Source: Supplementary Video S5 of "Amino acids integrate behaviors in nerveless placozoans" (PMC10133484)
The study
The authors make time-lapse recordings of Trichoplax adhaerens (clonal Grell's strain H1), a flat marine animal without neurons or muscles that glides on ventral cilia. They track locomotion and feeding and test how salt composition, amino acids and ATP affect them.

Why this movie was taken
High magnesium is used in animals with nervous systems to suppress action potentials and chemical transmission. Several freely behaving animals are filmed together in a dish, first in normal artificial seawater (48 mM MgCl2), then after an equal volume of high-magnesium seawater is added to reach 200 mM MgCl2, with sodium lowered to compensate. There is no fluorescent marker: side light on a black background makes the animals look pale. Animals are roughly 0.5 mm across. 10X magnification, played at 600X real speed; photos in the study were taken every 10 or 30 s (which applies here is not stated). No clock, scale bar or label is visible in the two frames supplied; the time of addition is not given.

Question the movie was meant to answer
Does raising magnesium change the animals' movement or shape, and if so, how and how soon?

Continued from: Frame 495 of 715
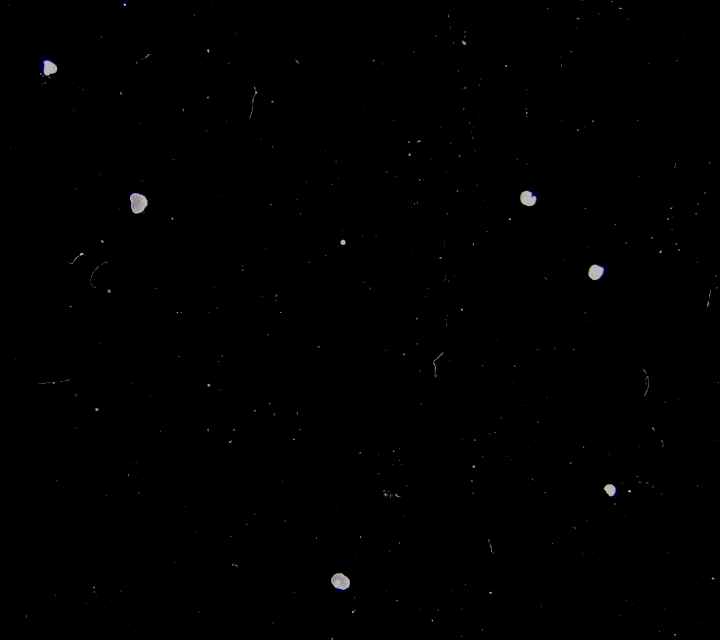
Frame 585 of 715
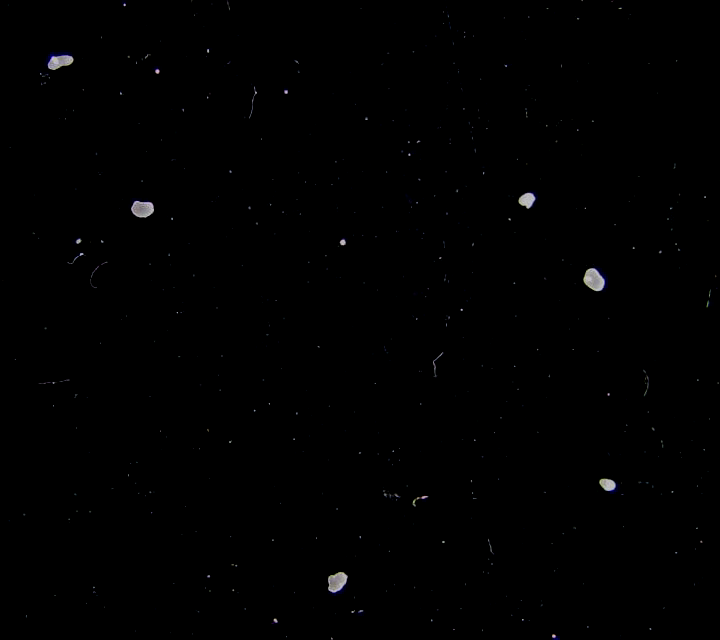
The contraction eases substantially but unevenly, while gliding stays almost absent. The right animal spreads from a small disc into a paler oval that nearly regains its baseline area, creeping less than half a body length over 15–45 minutes. The left animal keeps its full baseline area, changing its long axis while moving less than half a length, and the bottom one widens beyond its earlier size. Because these spread plates travel so little, reduced ciliated contact is a weak explanation for the lost gliding; the ventral cilia are probably beating more weakly or in conflicting directions, or finding too little mucus for traction, though neither cilia nor mucus is visible.

The upper-left animal stays compact until about 555–570, then stretches into a two-lobed bar by 585, the longest shape sampled since the contraction, and also recovers its area. Its cells can evidently still ease and redistribute tension. The central and lower-right animals remain small and bright, at about two thirds to three quarters of baseline area, and none reopens into a baseline-like sheet. Gradual adjustment of the contractile cells to magnesium, sodium or osmotic change would fit.

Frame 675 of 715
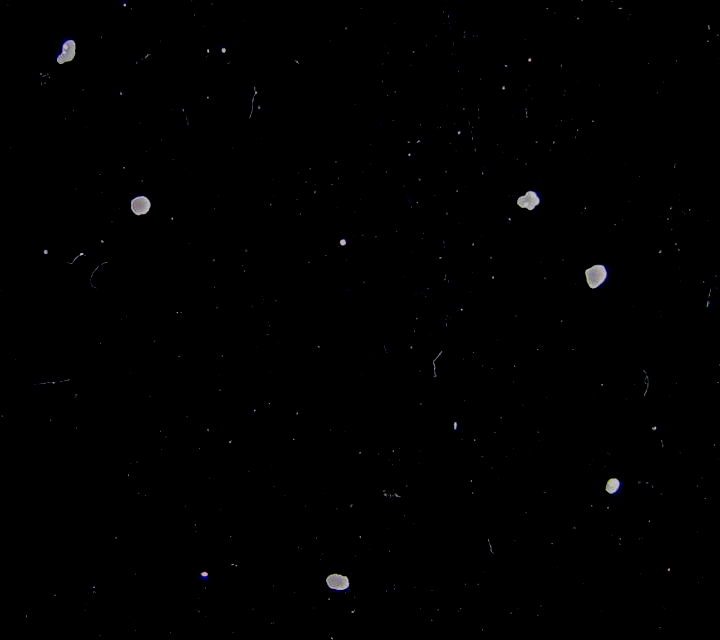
Travel has nearly stopped, yet the plates still reshape and their contraction continues to relax. Over another 15–45 minutes no animal ends more than about half a body length from its start, whereas baseline animals often covered two or three lengths in less time. Meanwhile the central animal partly spreads into several lobes and regains its baseline area, joining the upper-left, left, right and bottom plates. Only the lower-right plate stays small, at about three quarters. Contraction and net propulsion are therefore affected unequally. High magnesium or low sodium may weaken ciliary beating, disrupt its common direction, deprive the animals of mucus for traction, or make the lower epithelium stick; the unseen cilia cannot separate these.

The left animal keeps shifting its long axis, indents one side by frame 645, then rounds into a smooth, pale disc by 675. The right animal narrows around 630–645 and broadens again, the bottom one lengthens into an oval, and the upper-left one shortens from its bar and re-extends along a new axis. None forms the translucent, dark-centred sheet of the baseline, so extreme spreading may still be suppressed even though ordinary size has returned. Recovery in normal seawater remains untested here.

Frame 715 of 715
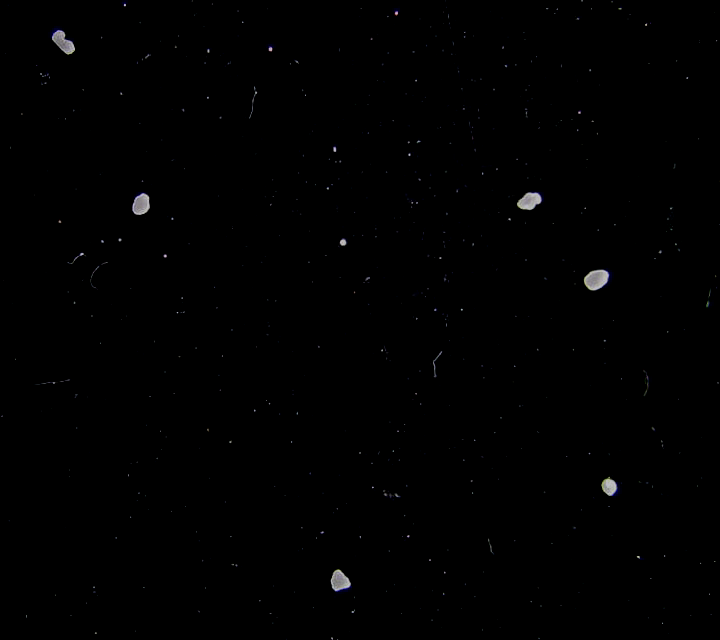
After roughly 1–3 hours in the new seawater, the animals settle into a state of little travel but continued shape change. Over these last 7–20 minutes the upper-left one shifts about half a body length and the other five barely leave their spots. The right animal swings its long axis from along to across its earlier direction, either by reshaping or by turning on the spot, which cilia beating in conflicting directions could drive. The bottom one turns from an oval into a blunt triangle by frame 695 and keeps that form, while the upper-left one deepens a bend in a bar as long as many baseline strips. The lower-right plate remains the smallest, but it too has grown slightly.

So raised magnesium with lowered sodium is followed within minutes by contraction, which later relaxes until five of the six animals in view are back at or above their ordinary area, and more gradually by a near loss of net gliding that does not recover. Living contractile cells still act locally, so this is not general paralysis. Impaired ciliary drive, lost coordination through peptide release, poor mucus traction or tighter adhesion could each explain it. Without a low-sodium control or washout, neither magnesium's own role nor reversibility is settled here.

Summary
Trichoplax is a thin plate without muscles or neurons. From other work, ventral cilia with secreted mucus drive gliding (PMC6737977), while contractile epithelia and possibly fibre cells reshape the plate.

In normal seawater (frames 1–357, about 1 or 3 hours at 10 or 30 s per frame), each animal keeps its own schedule. Plates stretch into strips, round up, and open into translucent sheets. Between frames 1 and 339 the upper-left animal ends roughly eight body lengths away, while the right one hardly travels. Opposing paths argue against drift.

The dish jumps between frames 357 and 359, very probably marking the addition. The upper-left plate contracts across the jump, the others over the next minutes, and by frame 381 (4–11 minutes) no sheet or strip remains. Contraction deepens to about frame 401: four plates fall to roughly 45–75% of their usual area, while the left and bottom ones change little. Gliding continues to about frame 393, then fades to a low plateau by about 495. From about 525 the plates spread again, and by 715 five of six are back at or above baseline area, yet travel does not return.

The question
Yes: after the high-magnesium solution, shape changes first and travel later. One plate contracts within about 20–60 seconds (frames 357–359), the others draw in over 4–11 minutes (to 381), and shrinkage is strongest around 400–500. Travel is normal for the first 6–17 minutes (to about 393). Averaged over six animals, net travel per 40 frames is about 0.7 body length before and never below 0.37; after 495 it stays at or below about 0.2. From 405 to 715 no animal ends more than about one and a half body lengths from its start; before, three ended three or more away between 1 and 339.

The movie answers whether, how and how soon fairly clearly, but the cause only partly. Sodium fell too, stirring may explain the first contraction, lighting changed, and there is no low-sodium control or washout. In the study's glycine movie, animals keep elongated shapes and keep travelling after the addition, so adding solution need not cause these effects.

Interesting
First, travel and shape separate. Late plates regain their area and keep re-bending while nearly stationary (585–715), so reduced contact cannot explain the lost gliding. The study's low-calcium movie looks similar: animals stay in place but change shape. In other work, calcium-free seawater impairs gliding although cilia still beat, and it cuts mucus secretion (PMC6737977). Magnesium might act the same way by blocking calcium entry. I am fairly sure of the separation, not the mechanism. High-speed imaging of ventral cilia and mucus staining would distinguish slower beating, lost alignment, poor traction and adhesion.

Second, contraction is transient, whereas the loss of travel is not; only the lower-right plate stays clearly small, at about 80% of baseline area by the end. This could reflect osmotic or ionic adjustment, or blocked release of peptides that coordinate the plate. I am fairly sure of the recovery, but peptide involvement is a guess. Osmolarity-matched low-sodium and high-magnesium controls, washout, and added peptides would test it.

Third, baseline plates repeatedly take a translucent, dark-centred form at different times (central near 130–147, lower-right near 207–223 and 355–357), and it is not seen after the contraction settles, even once area recovers. It may be a relaxed or cupped phase of a normal cycle that the new solution suppresses. I am confident it recurs, unsure what it is. Side-view imaging with calcium reporters could show.

